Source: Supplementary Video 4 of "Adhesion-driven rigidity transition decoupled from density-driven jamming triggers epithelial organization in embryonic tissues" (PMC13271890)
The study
The authors vary cell packing (the fraction of tissue occupied by cells) and cell–cell adhesion (relative surface tension at contacts) in the early zebrafish blastoderm, and ask how each relates to the tissue's material state and organization. The blastoderm sits on a yolk cell; an outer epithelial enveloping layer encloses deep cells bathed in interstitial fluid.

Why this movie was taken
It compares two live embryos at the blastoderm margin during epiboly stages. Left, wild type, labelled "coupled α-Φ solidification" (α, relative surface tension; Φ, cell fraction). Right, wild type with mannitol, labelled "uncoupled α-Φ solidification"; mannitol is injected into the interstitial space to make it hypertonic and lower the cell fraction. The labels are the authors' names for the conditions. Green, membranes (Lyn-Tomato); magenta, nuclei (H2B-GFP); grey to white, interstitial fluid (dextran-647). Frames are 207.14 s apart; the printed clock runs from 0 to 127 min. Scale bar 50 µm.

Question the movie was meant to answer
How are the cells and the interstitial fluid arranged over time in each condition, and do the two differ?

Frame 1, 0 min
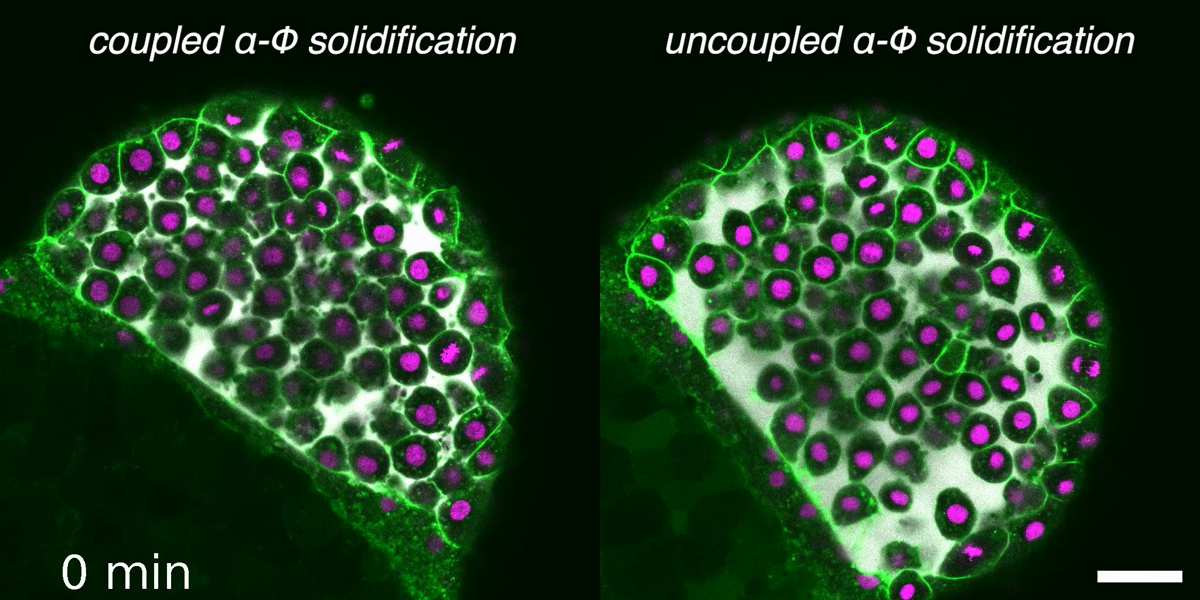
The zebrafish blastoderm is a cap of loosely adhering deep cells on the yolk cell, sealed by the epithelial enveloping layer. The dextran-filled interstitial fluid stops beneath that layer, as expected if its tight junctions hold the fluid in. Nuclei along the yolk border probably belong to the yolk syncytial layer.

Deep cells set their contacts by balancing cortical tension at the cell–fluid surface against the tension left at cell–cell contacts, which cadherin adhesion helps lower. A lower α favours broader, flatter contacts. Normally, tighter contacts and higher cell fraction can rise together and stiffen the tissue. Mannitol should draw water into the interstitium osmotically, lowering Φ without necessarily changing α, so the experiment asks what adhesion does when cells have room.

The embryos already differ. In wild type, deep cells are fairly crowded and fluid fills narrow, connected gaps, with larger pockets near the yolk and margin. With mannitol, fluid forms a broad continuous space along the yolk and beneath the enveloping layer, and many cells are rounded and partly isolated. Yet pairs and small groups still share contacts, so adhesion has not been abolished. Condensed mitotic chromosomes in both embryos show that cells are still dividing, so mannitol has not blocked mitotic entry.

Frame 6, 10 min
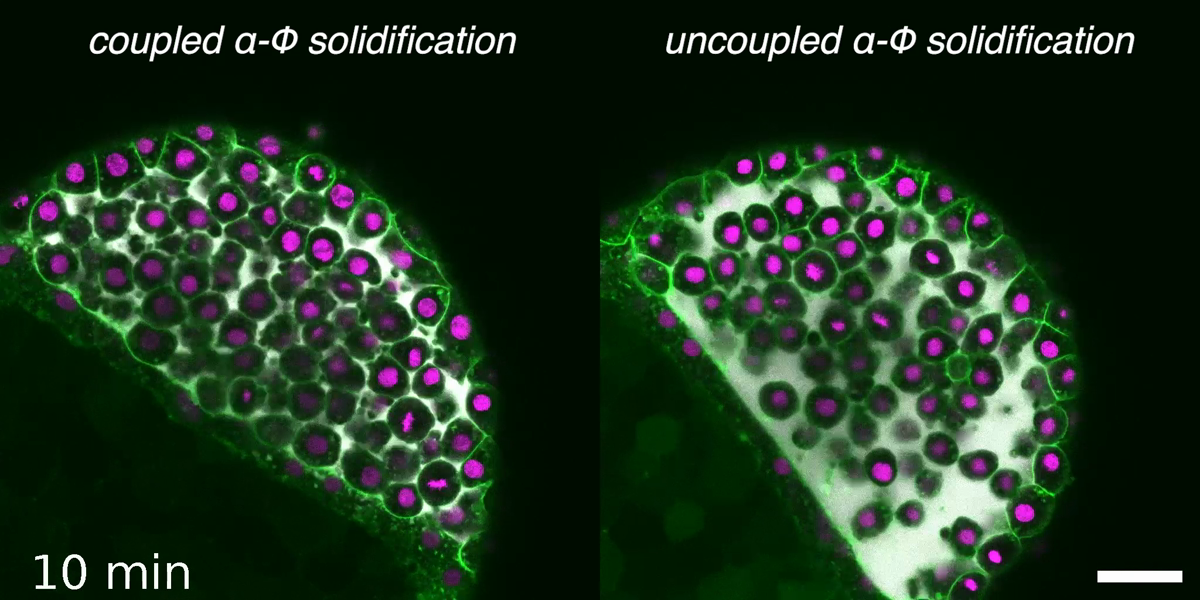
The wild-type deep cells are redistributing their interstitial fluid, while the mannitol embryo keeps its fluid pooled. In wild type, the large pockets against the yolk are gone from this section by 10 min, and deep cells now lie close to the yolk surface. Fluid persists as thin channels, junction-sized gaps and a narrower pocket under the enveloping layer. Cell rearrangement probably displaced the fluid, though cells or fluid moving out of this single plane could contribute, so this does not yet show that total Φ has risen.

With mannitol, the fluid layer along the yolk stays open and the region toward the margin becomes more cell-poor. Deep cells remain mostly rounded, but contacts persist in small groups, suggesting that adhesion can hold neighbours together locally without closing the larger space.

Division continues in both embryos. Near the wild-type margin, one rounded cell condenses its chromosomes and aligns them within about 7 min. In other systems, mitotic cortical tension opposes contact expansion, so divisions may loosen contacts briefly.

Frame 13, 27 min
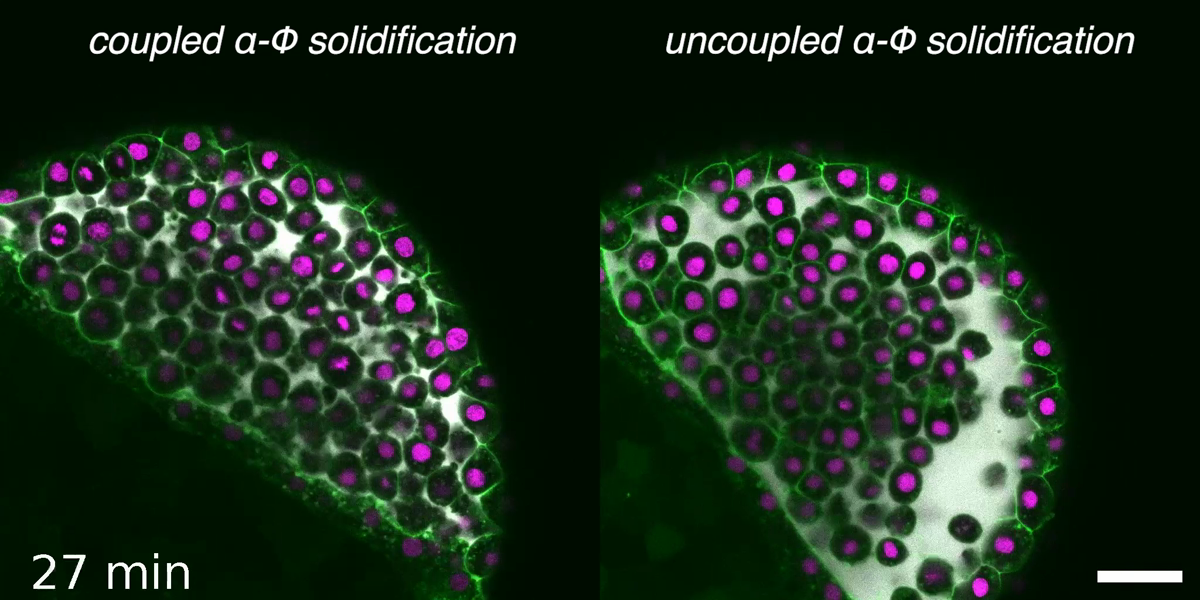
The mannitol embryo's deep cells are sorting away from their fluid. At 10 min they were mostly rounded and spread through it. By 17 min small groups share flattened contacts, and by 27 min these have merged into one compact mass with little dextran between cells. Dextran among the innermost cells falls by about half from 10 to 27 min, while their nuclei dim by only about a quarter and wild-type gaps stay as bright, so dimming with depth does not explain the whole loss. The mass now meets the yolk away from the margin, closing much of the fluid layer there. Fluid remains in a large, cell-poor pocket beneath the enveloping layer toward the margin, with a few stragglers.

Adhesive cells with room to move probably gain contact area by clustering, pushing fluid outward much as two liquids demix. Local contacts can therefore tighten while overall Φ stays low, although cells entering this plane may contribute.

Wild-type deep cells stay spread through the blastoderm, with fluid in fine gaps and modest pockets under the enveloping layer. The aligned chromosomes near its margin separated by 13 min, and divisions continue without breaking up the packing.

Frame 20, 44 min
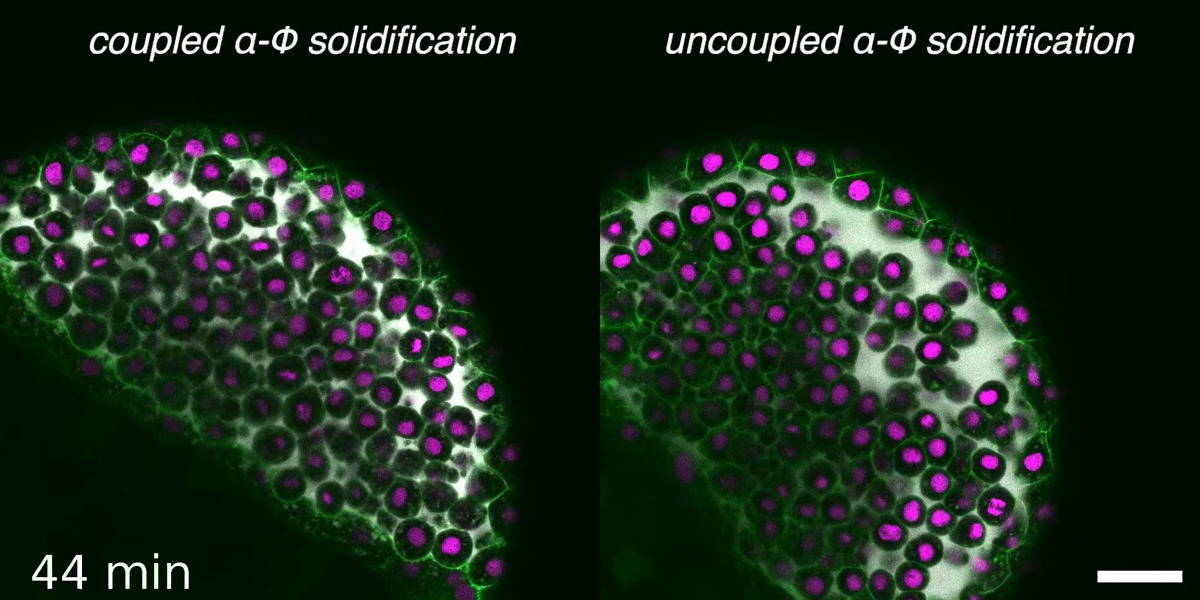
The mannitol embryo's deep cells keep compacting, and their cohesive mass now reaches the margin. Between 31 and 37 min, cells fill much of the marginal pocket and narrow the remaining fluid along the yolk to a thin film. By 44 min the inner cells meet in polygonal outlines with little dextran between them, while fluid is left in a crescent under the enveloping layer and smaller pockets toward the margin. Cells bordering that fluid stay rounder, as expected if contact area depends on having neighbours to adhere to. The step from 34 to 37 min is abrupt in both embryos at once, so a shift of the section probably brought in some of the marginal cells. Compaction at the centre began earlier and continues after the step, and the flattened contacts support it, although signal also weakens with depth.

Wild-type deep cells stay rounder and evenly spread. Fluid still threads between them, though pockets beneath the enveloping layer have widened, so some local segregation occurs here too.

Division persists near both margins; one mannitol cell aligns its chromosomes by 41 min and appears to be separating them at 44.

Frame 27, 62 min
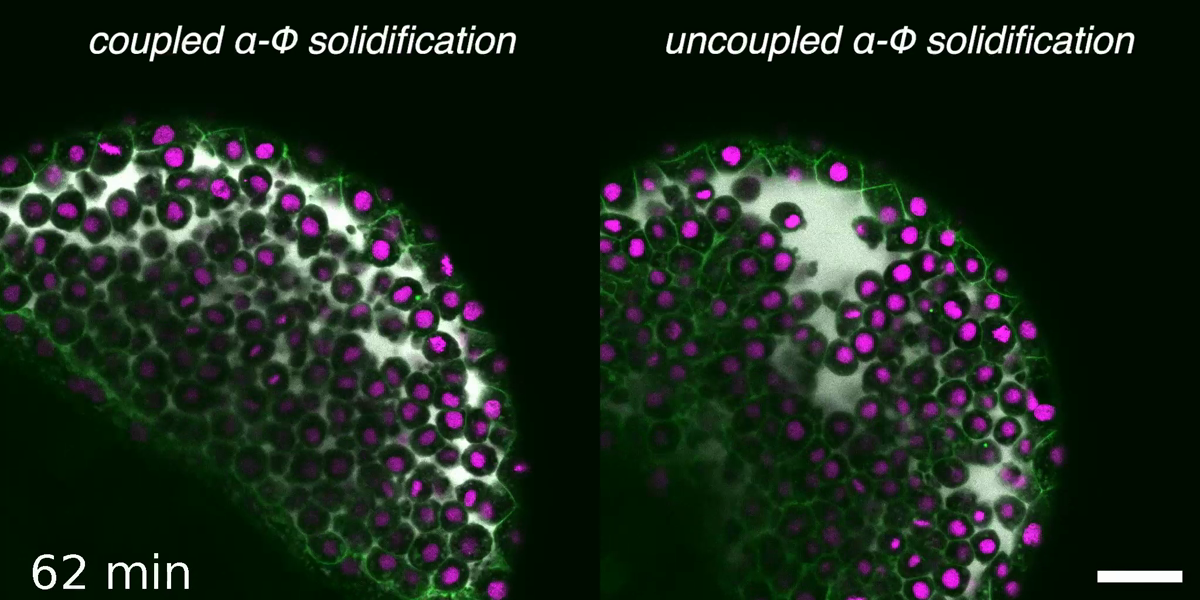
The mannitol embryo's deep cells are closing the fluid crescent under the marginal enveloping layer, so the fluid is coarsening into fewer pockets. Cells gather there from 48 min, and by 58 min many touch one another and the enveloping layer, with some flattened contacts. Open fluid spaces in this section are now about half as extensive as at the start. At 62 min most visible fluid occupies a large pocket farther from the margin, a cleft reaching inward from it, and a smaller marginal pocket. Dim gaps also open along the yolk from about 51 min, so the narrowing there was reversible or the section has shifted. My picture of fluid being pushed simply outward was therefore too simple: fluid also remains between cell groups. Adhesion probably favours filling small gaps while large ones persist, but migration or cells entering the plane could contribute. The few cells left in the pocket are rounded or irregular, some with small protrusions.

Wild-type deep cells are segregating more mildly: fluid joins into a band beneath the enveloping layer, while thin gaps still separate rounded inner cells.

Divisions continue, including one in the wild-type enveloping layer, whose chromosomes condense at 58 min and align by 62.

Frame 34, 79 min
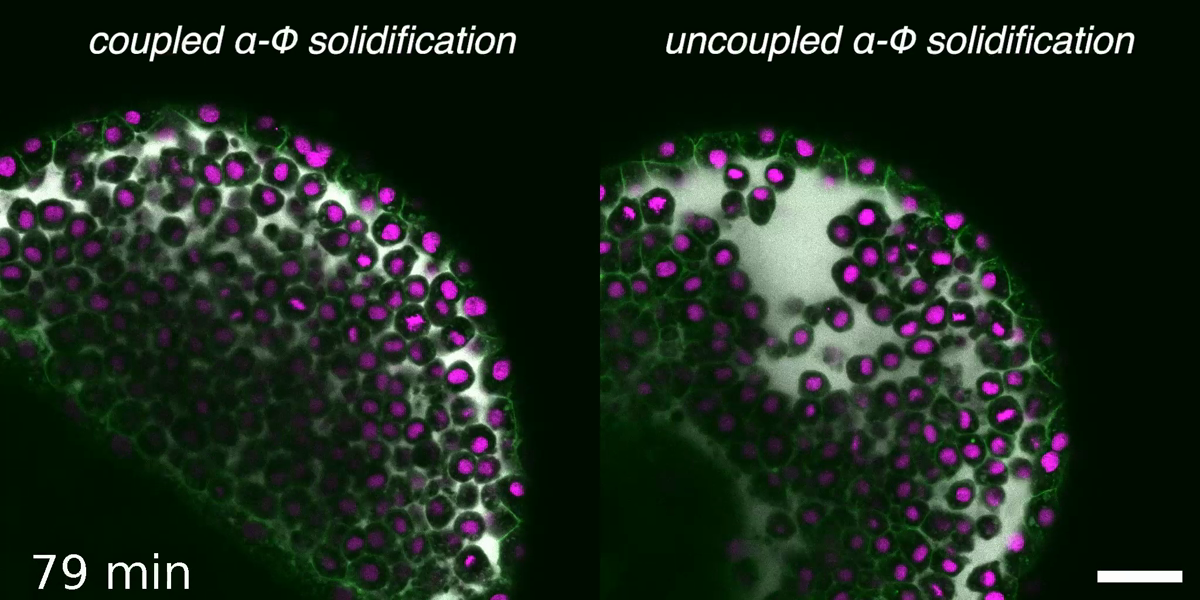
The mannitol embryo's fluid is reconnecting, so its deep cells have not simply kept compacting. The large pocket beneath the enveloping layer joins the inner cleft by 65–69 min and remains a broad lake at 79, while the marginal pocket lengthens. The gaps that had opened along the yolk also join into a continuous layer from 65 to 72 min, and open fluid spaces regain roughly their starting extent in this section.

Cells facing the lake are rounded, while those behind them away from the margin still share flattened contacts. Marginal cells are looser, with small groups bridging fluid. Adhesion thus seems able to hold local clusters without closing large spaces; fluid pooling, cell movement and yolk doming could all reshape the lake.

Wild-type deep cells are instead moving into the fluid band under the enveloping layer, breaking it up away from the margin by 79 min, though a strip persists along the margin. Inner cells stay closely packed, with fine gaps.

Aligned chromosomes show that divisions continue in both embryos.

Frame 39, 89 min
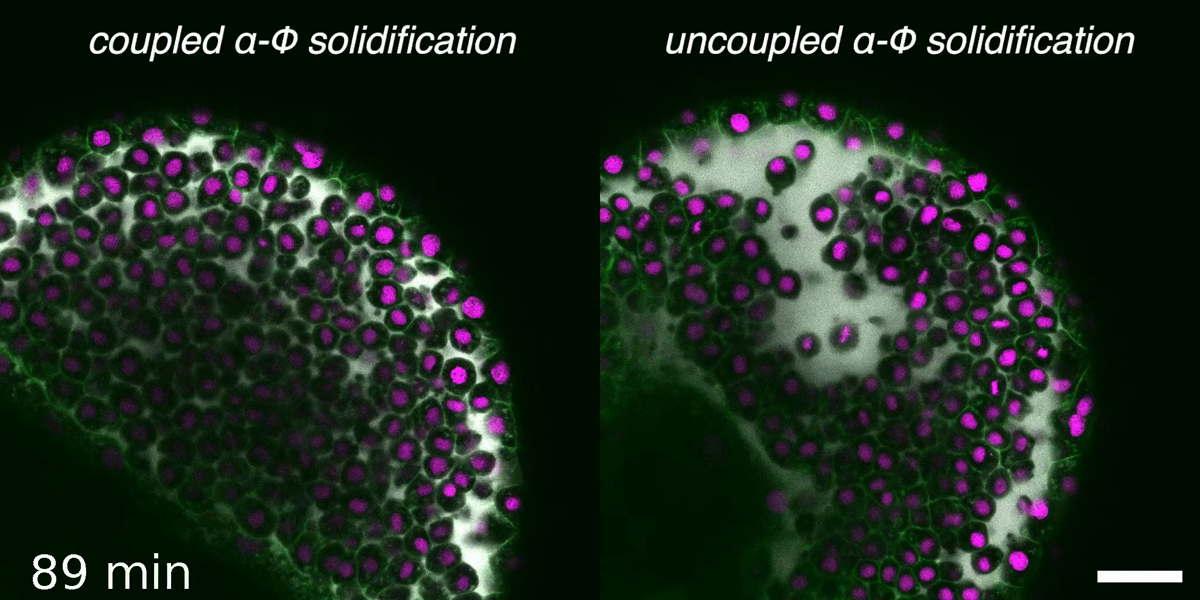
The mannitol embryo's deep cells are demixing again: marginal cells that were loose at 79 min gather by 86 min into a packed group, and the small fluid spaces among them mostly close. Fluid collects instead in the lake beneath the enveloping layer, a longer marginal pocket and a thin layer along the yolk. Adhesion probably drives this by rewarding contact between nearby cells while leaving the large spaces open, so tissue behind the lake can be tight although Φ averaged over the whole blastoderm stays low. Cells facing the lake remain rounded. Both embryos then jump between 86 and 89 min, the mannitol one by about 25 µm, so differences across that step may reflect a new field or section; the gathering at 86 min came before it.

At 89 min, a nearly isolated cell in the lake aligns its chromosomes, so broad contact with neighbours is not needed to reach metaphase.

Wild-type deep cells stay evenly spread with fine gaps inside. Their fluid pockets beneath the enveloping layer look larger at 89 min, both away from the margin and along it, but this appears only after the jump, so it does not show that the band re-formed.

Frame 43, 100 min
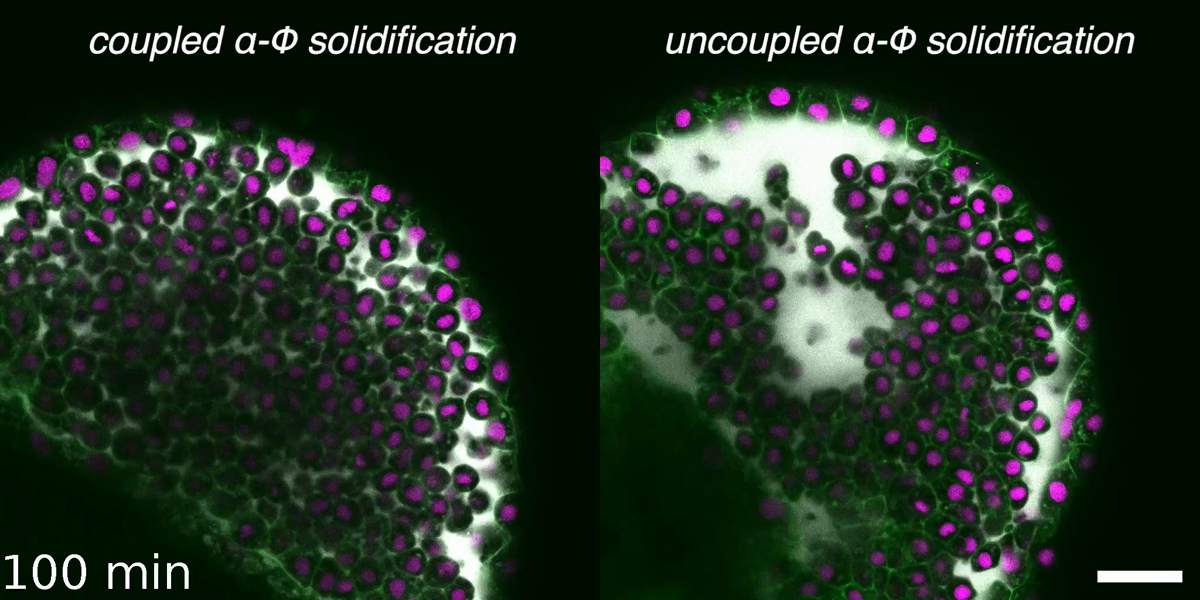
The mannitol embryo's deep cells are sharpening the boundary between cohesive tissue and fluid. The lake's inner pocket, which held several loose cells at 89 min, is almost clear by 100 min, while a few loose cells still dot the neck that joins it to the outer crescent. The group toward the margin now ends in a front of rounded cells, while the mass on the opposite side keeps flattened, polygonal contacts. A few touching cells nearly bridge the neck, and the yolk-side fluid widens away from the margin. Adhesion probably recruits stragglers and closes small gaps without closing the large spaces, although cells crossing the plane remain an alternative. Dextran and membrane signal brighten together in both embryos at 96 min while nuclei do not, so this is more likely a change in imaging than a more concentrated fluid.

The isolated metaphase cell seen at 89 min may have divided by 93 min, when two faint nuclei lie nearby. A poorly attached cell in the neck aligns its chromosomes by 96 min.

Wild-type deep cells stay evenly packed inside with fine gaps; fluid pockets under the marginal enveloping layer widen, so segregation remains milder and mostly superficial.

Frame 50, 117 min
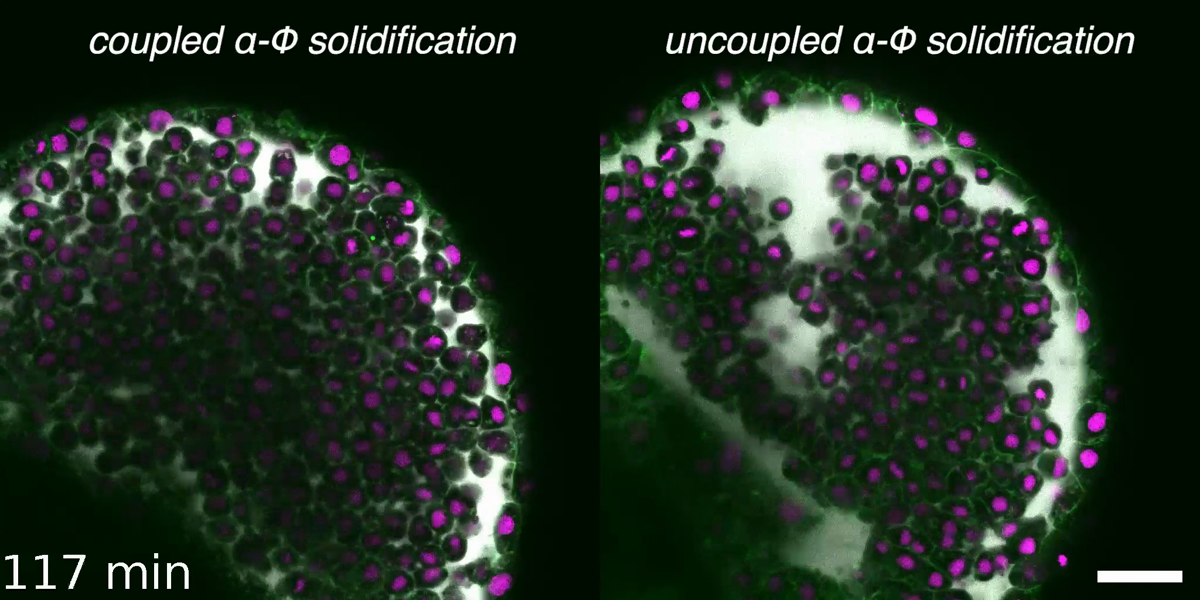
The mannitol embryo's two cell masses are coming together across the neck, splitting the lake. Loose cells fill the neck at 103 min, a chain nearly spans it by 113, and at 117 tissue separates a shrunken inner pocket from the lake. Adhesion probably zips the facing groups together once cells touch, displacing fluid toward the borders, though the section may also have shifted. Fluid forms a nearly continuous yolk-side layer and a longer pocket under the marginal enveloping layer.

Along the yolk, cells with clear membrane outlines now lie on the yolk side of this fluid, both toward the margin and at the opposite end, and a wedge of fluid widens between them and the mass above from 103 to 117 min. They may be internalizing mesendoderm: in zebrafish these cells turn in at the margin and form a layer beneath the epiblast (PMC5450835). No fate marker is shown, so a change of section is also possible.

Divisions feed the tissue: a neck cell appears to separate its chromosomes at 103 min, and several more align theirs by 117. The packed mass opposite the margin shows fewer clear polygonal outlines, so contacts may loosen for mitosis, or the membrane signal has weakened.

Wild-type deep cells remain evenly spread with fine gaps inside. Their largest pockets stay beneath the enveloping layer, but patches of fluid also appear along the yolk by 113–117 min; no comparable inner lake forms.

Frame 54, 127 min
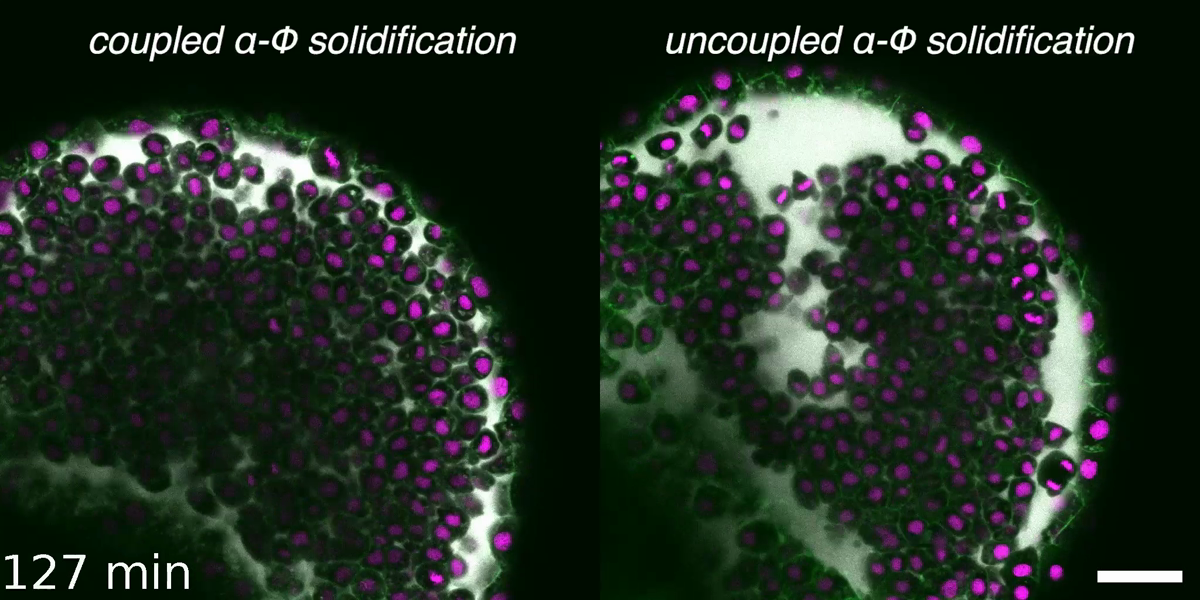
The mannitol embryo's tissue bridge across the neck holds through 124 min and only begins to loosen at 127. At 124 min touching cells, one with aligned chromosomes, still span it; at 127 the cells stand apart and dextran brightens between them, but one out-of-focus cell still lies in the gap, so the inner pocket and lake are at most partly rejoined. The bridge is only one or a few cells thick, so cell movement, division or a small drift of the section could loosen it. Both masses stay tightly packed, with rounded cells facing fluid; two weakly attached cells align their chromosomes at the lake's edge by 127 min.

On the yolk side of the fluid, the lining cells now extend farther from the margin, led by separate rounded cells, while others enter from the opposite end. This looks like mesendoderm spreading along the yolk, though identity is not marked.

Wild-type deep cells also stay packed, but their patches of yolk-side fluid join into a continuous layer by 124 min and fluid widens beneath the enveloping layer, so wild type segregates fluid to both surfaces.

By the end, wild-type fluid thus lies in fine gaps and along the tissue's two surfaces, whereas mannitol leaves dense cell groups divided by large fluid spaces. This fits local adhesion persisting at low overall Φ, although neither α nor tissue stiffness is measured here.

